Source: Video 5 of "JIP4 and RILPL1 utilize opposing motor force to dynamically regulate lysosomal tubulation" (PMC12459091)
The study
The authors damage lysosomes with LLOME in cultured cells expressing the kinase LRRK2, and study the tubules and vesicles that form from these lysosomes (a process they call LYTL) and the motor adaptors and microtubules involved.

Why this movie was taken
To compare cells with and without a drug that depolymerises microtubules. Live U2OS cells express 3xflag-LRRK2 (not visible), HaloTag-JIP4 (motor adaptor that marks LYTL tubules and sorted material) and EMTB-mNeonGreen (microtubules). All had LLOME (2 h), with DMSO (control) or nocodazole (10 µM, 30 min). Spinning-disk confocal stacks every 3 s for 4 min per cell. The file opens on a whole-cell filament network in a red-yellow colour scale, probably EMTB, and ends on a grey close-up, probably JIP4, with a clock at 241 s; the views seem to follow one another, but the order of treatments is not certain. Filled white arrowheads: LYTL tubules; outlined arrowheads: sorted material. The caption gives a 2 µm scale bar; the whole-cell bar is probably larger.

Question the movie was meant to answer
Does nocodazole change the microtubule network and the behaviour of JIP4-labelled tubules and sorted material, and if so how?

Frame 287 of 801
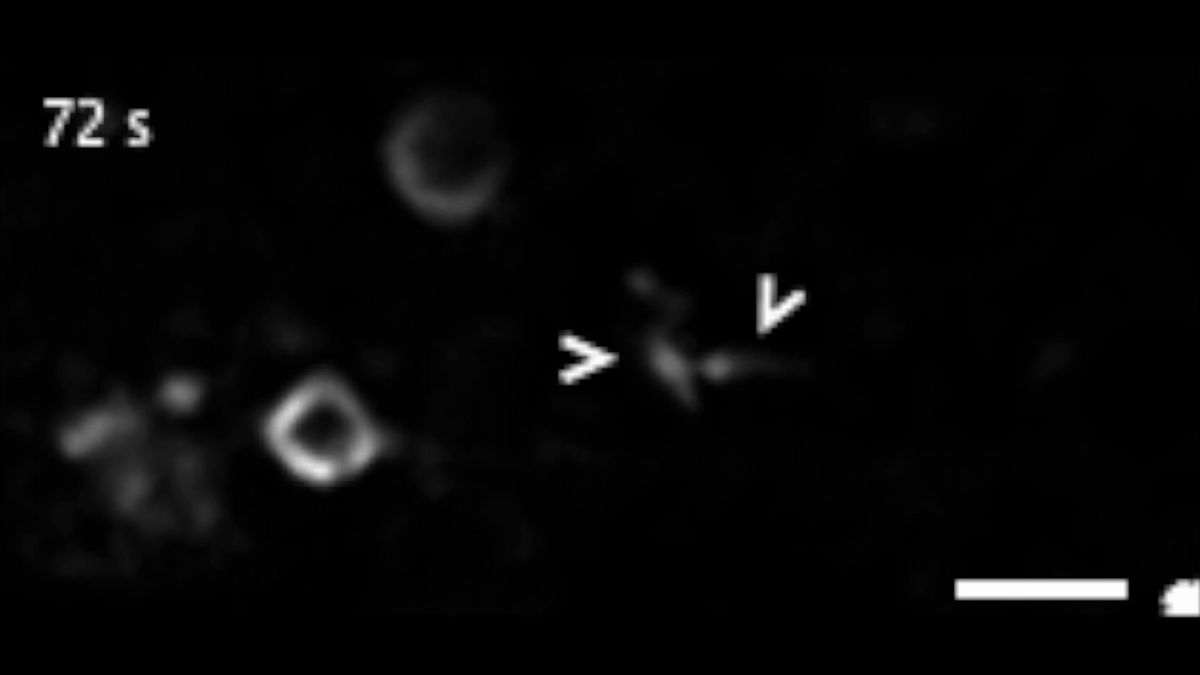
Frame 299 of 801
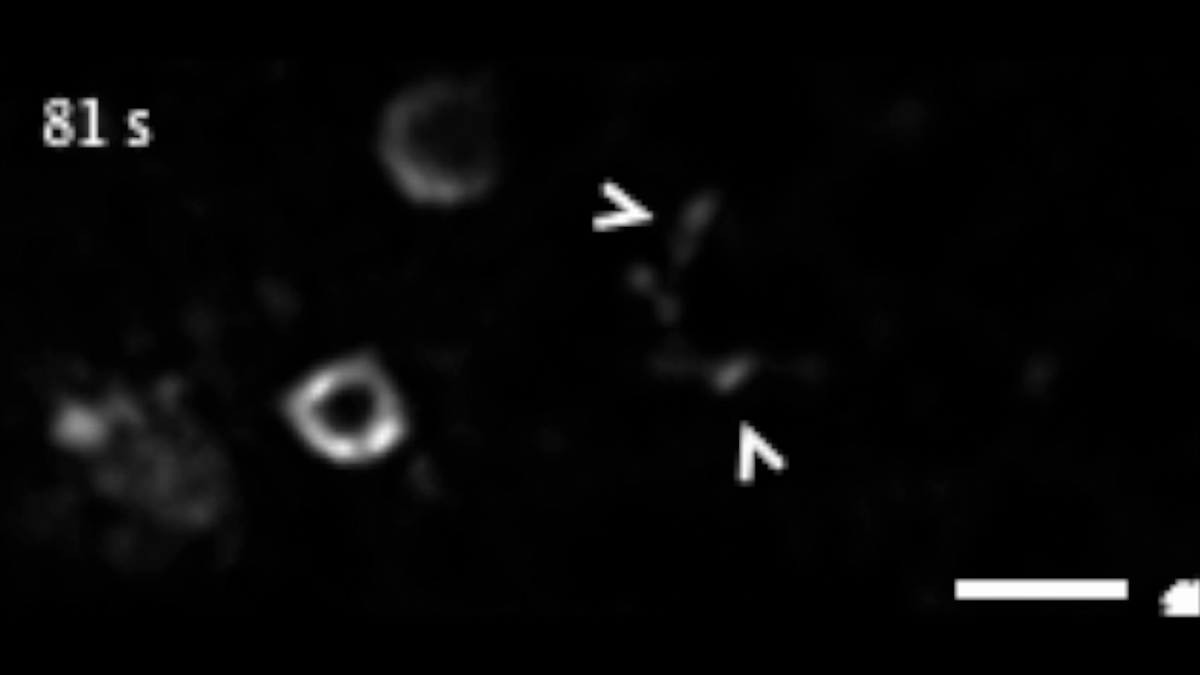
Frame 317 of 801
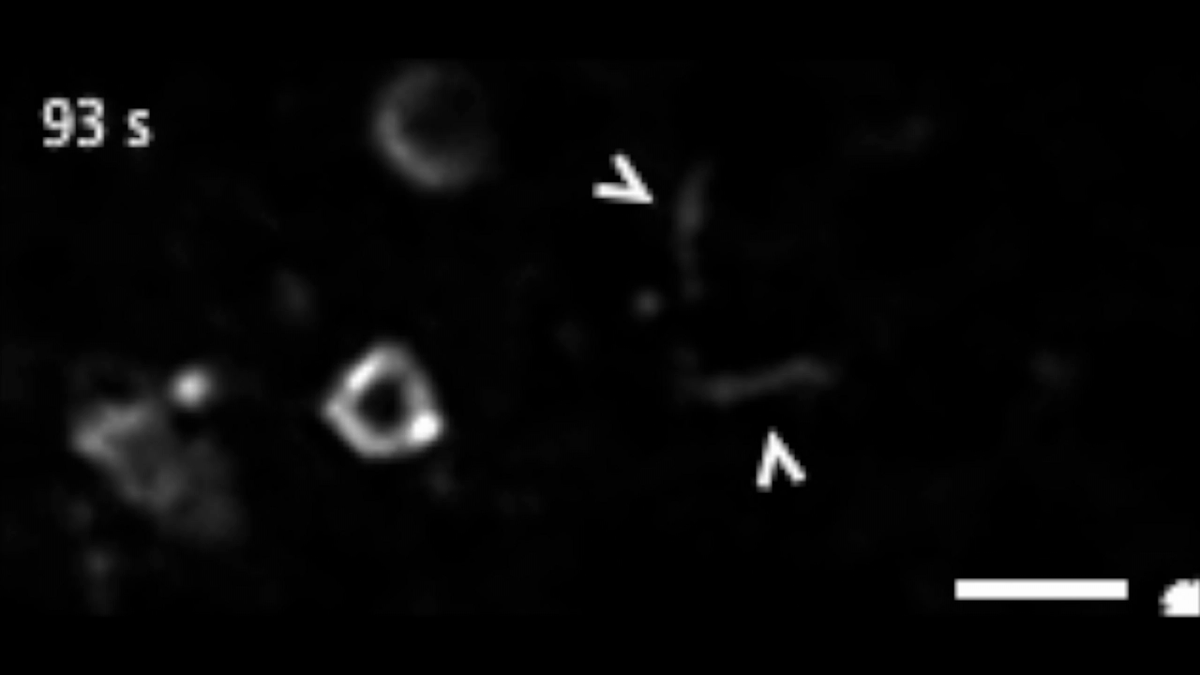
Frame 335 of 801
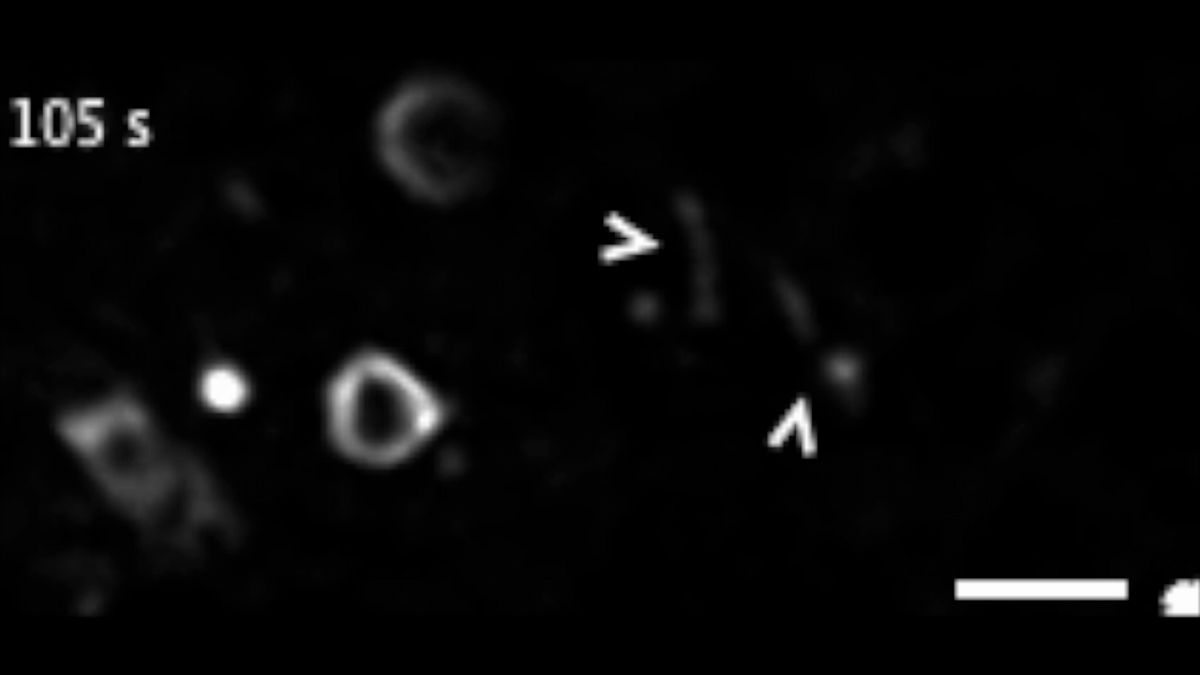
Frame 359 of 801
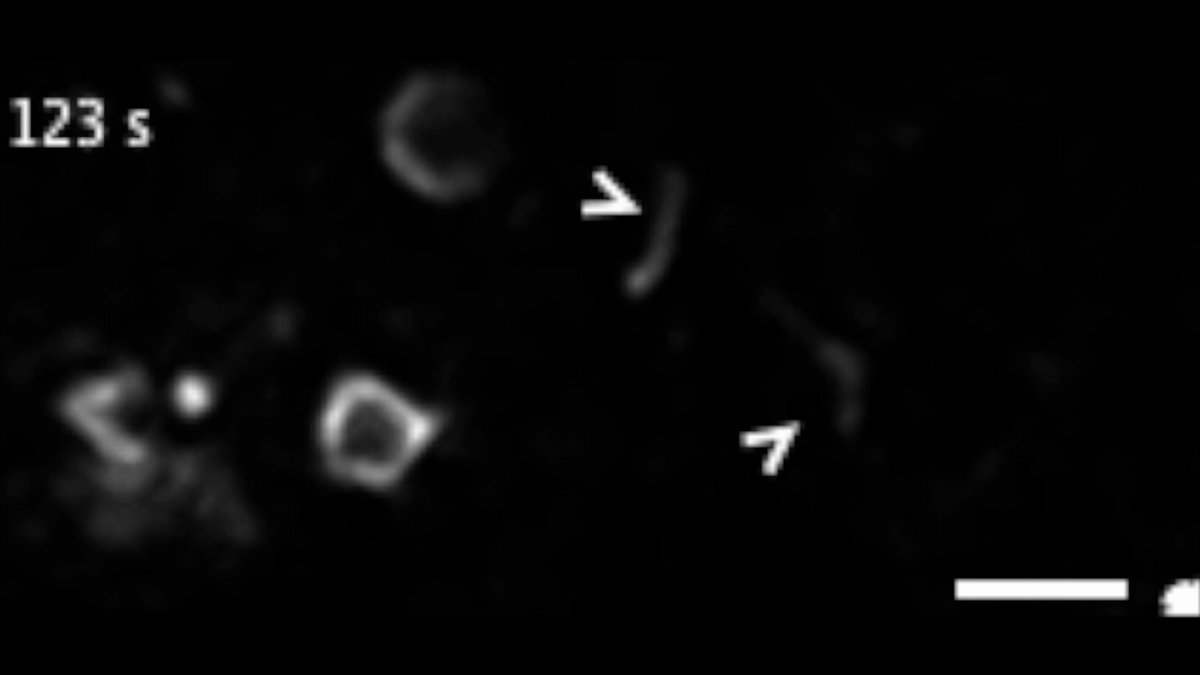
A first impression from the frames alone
A JIP4-rich corner forms where the moving lysosome meets a small pre-existing JIP4 spot, which then seems to travel with it. Seen: a faint spot lies in nearly the same place below the tubule from about 33 s. As the lysosome drifts up to it, the JIP4-rich corner appears at 84 s facing it. Between 84 and 99 s the spot shifts outward by about the same amount as the lysosome, and it remains nearby at 105–111 s. Inference: contact with a vesicle, ER site or microtubule may concentrate JIP4 locally, or the corner may form first and capture the spot. This gives a possible trigger for the hotspot that the notes left unexplained.

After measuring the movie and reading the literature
Bright lysosome corner predates its supposed contact trigger
In one damaged lysosome (1 of 1), a bright JIP4 patch appears on the side where a tubule had recently broken off and half a micrometre from a faint neighbouring spot, so the idea that meeting the spot created the patch is not supported and the real cause is unknown.

The tests that would settle the cause, raw stacks with a membrane marker and many fissions, cannot be run here. Everything below rests on one lysosome and one corner event.

After LLOME, lysosomes carrying LRRK2 recruit JIP4 and send out tubules that break off. The first reader proposed that a drifting lysosome meets a small JIP4 spot, a JIP4-rich corner forms there, and the two travel together.

Both objects exist. The faint spot is detectable from 24 s and stays within 0.4 µm in x until 87 s; its sector holds 11 equal peaks in 18 frames, others 0-3. The corner is 1.3-2.0 times the typical ring brightness at 17 of 17 time points from 75 s.

The proposed order fails. The corner appears at 75 s, not 84 s, with the spot 0.50 µm from the ring's edge; later gaps are 0.33-0.48 µm. The ring's apex points 14-37 degrees away from the spot in 9 of 9 time points from 84 to 108 s, and the corner remains at four times when no spot is detected. A shared shift of about 30 px is real but no larger than the spot's earlier wandering, and steps do not correlate significantly (n=9). Towing is possible, not shown. A weak signal between apex and spot keeps a tether possible, though blur contributes.

What is seen instead is that the tubule left from this side at 45-48 s and an outward point stayed there, turning toward the lower right, before the corner brightened. I first took this to mean that the stump was drawn in and its JIP4 became the corner. My own mass balance speaks against that: the stump held 24.6k units and lost 8.8k, while the ring beside it gained 75.7k, and after 75 s the two signals rise together rather than trade off. So the position near the former tubule side is seen; the same membrane site is inferred; the source of the extra JIP4 is untested. Other ring sectors were at times as bright, and display scaling or turning in depth remains possible.

In nocodazole, one lysosome also shows bright corners on two sides, so they do not need an intact network. No other opened movie offers a comparable encounter.

The paper shows this lysosome in Fig S4F without comment on the corner; Fig S5 adds only the network. The nearest paper I opened reports WHAMM and actin at autolysosome tubule bases. What is left as new is one example of a JIP4 patch after fission.

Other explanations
1. Contact with the spot triggers the corner. For: nearness; weak signal on the apex-to-spot line (11.4 at 60 s, 10.6 at 72 s, 15.1 at 90 s; off-axis mostly 0-2.5, but up to 13.8 at 102-114 s on one side); the stump reaches toward the spot at 60-72 s. Against: 0.50 µm at onset, misaligned, corner persists without a detected spot. Blur can add to the line signal at small gaps. About 10%.
2. Corner first, then the spot is towed by a thin tether. For: order (75 s, then shift from about 87 s) and a gap of 0.38-0.48 µm from 78 to 108 s. Against: no significant step correlation; shift no larger than earlier wandering. About 15%.
3. Redistribution or recruitment of JIP4 along a microtubule, pulling out a corner. Untestable: no microtubule channel in the close-up. Included in the best explanation as one possible cause.
4. Delivery by another JIP4 object: a bright body abuts the ring's upper right at 63 s only, 12 s before onset, at a different angle. Not followed; about 5%.
5. Projection or display effect. For: onset is one frame and intensities may be matched. Against: the rest of the ring does not brighten with it, and the spot's intensity does not follow the ring patch (rho 0.09, p 0.77). About 15%.

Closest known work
Nearest opened: PMC6697732 (passages read): WHAMM and actin puncta at budding sites and at the base of new tubules on autolysosomes. Same: a local protein patch at a tubule site. Different: protein, process, stimulus, and before growth rather than after fission. Left as new: at most one example of a JIP4 patch on the side of a former LYTL tubule.
PMC12459091 (opened): same movie and Fig S4F; tubule growth, fission and travel, not the corner.
PMC4752818 (opened, abstract and introduction): dynein clusters in microdomains on phagosomes; no tubule.
PMC11188082 (not opened): preprint of the source. PMC5412567 (not opened, search abstract): ER-endosome contacts promote tubule fission.
The 2020 LYTL paper (tried as PMC7673727) was not in the collection; the 2022 ER/LYTL paper was not found. Either might describe JIP4 patches.

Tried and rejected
Stump collapse as the JIP4 source: rejected as main source by mass balance and by the positive stump-corner correlation after 75 s. Contact: never touching and misaligned. Towing: correlation not significant, n=9. Bridge: weak, blur-confounded, with off-axis values up to 13.8. Site specificity against my reading: other sectors were also bright, for example peak ratio 1.59 at -130 degrees at 93 s and 1.58 at -165 degrees at 102 s. The largest apex lay on this side in 21 of 25 time points, but at 57, 60, 81 and 84 s another was larger. Drift: another ring moved the other way; the dot control was contaminated and not used. Nocodazole (1 lysosome): tracked left and right sectors, right 1.01-2.19 and left 1.09-2.66 times ring median (18 times), so bright corners also occur with few microtubules; the segmentation includes part of the adjoining bleb at some times, and an earlier fixed-window readout was discarded. A check's nocodazole part stopped on a missing frame. Circle fit at 57 s was pulled by a neighbouring dot.

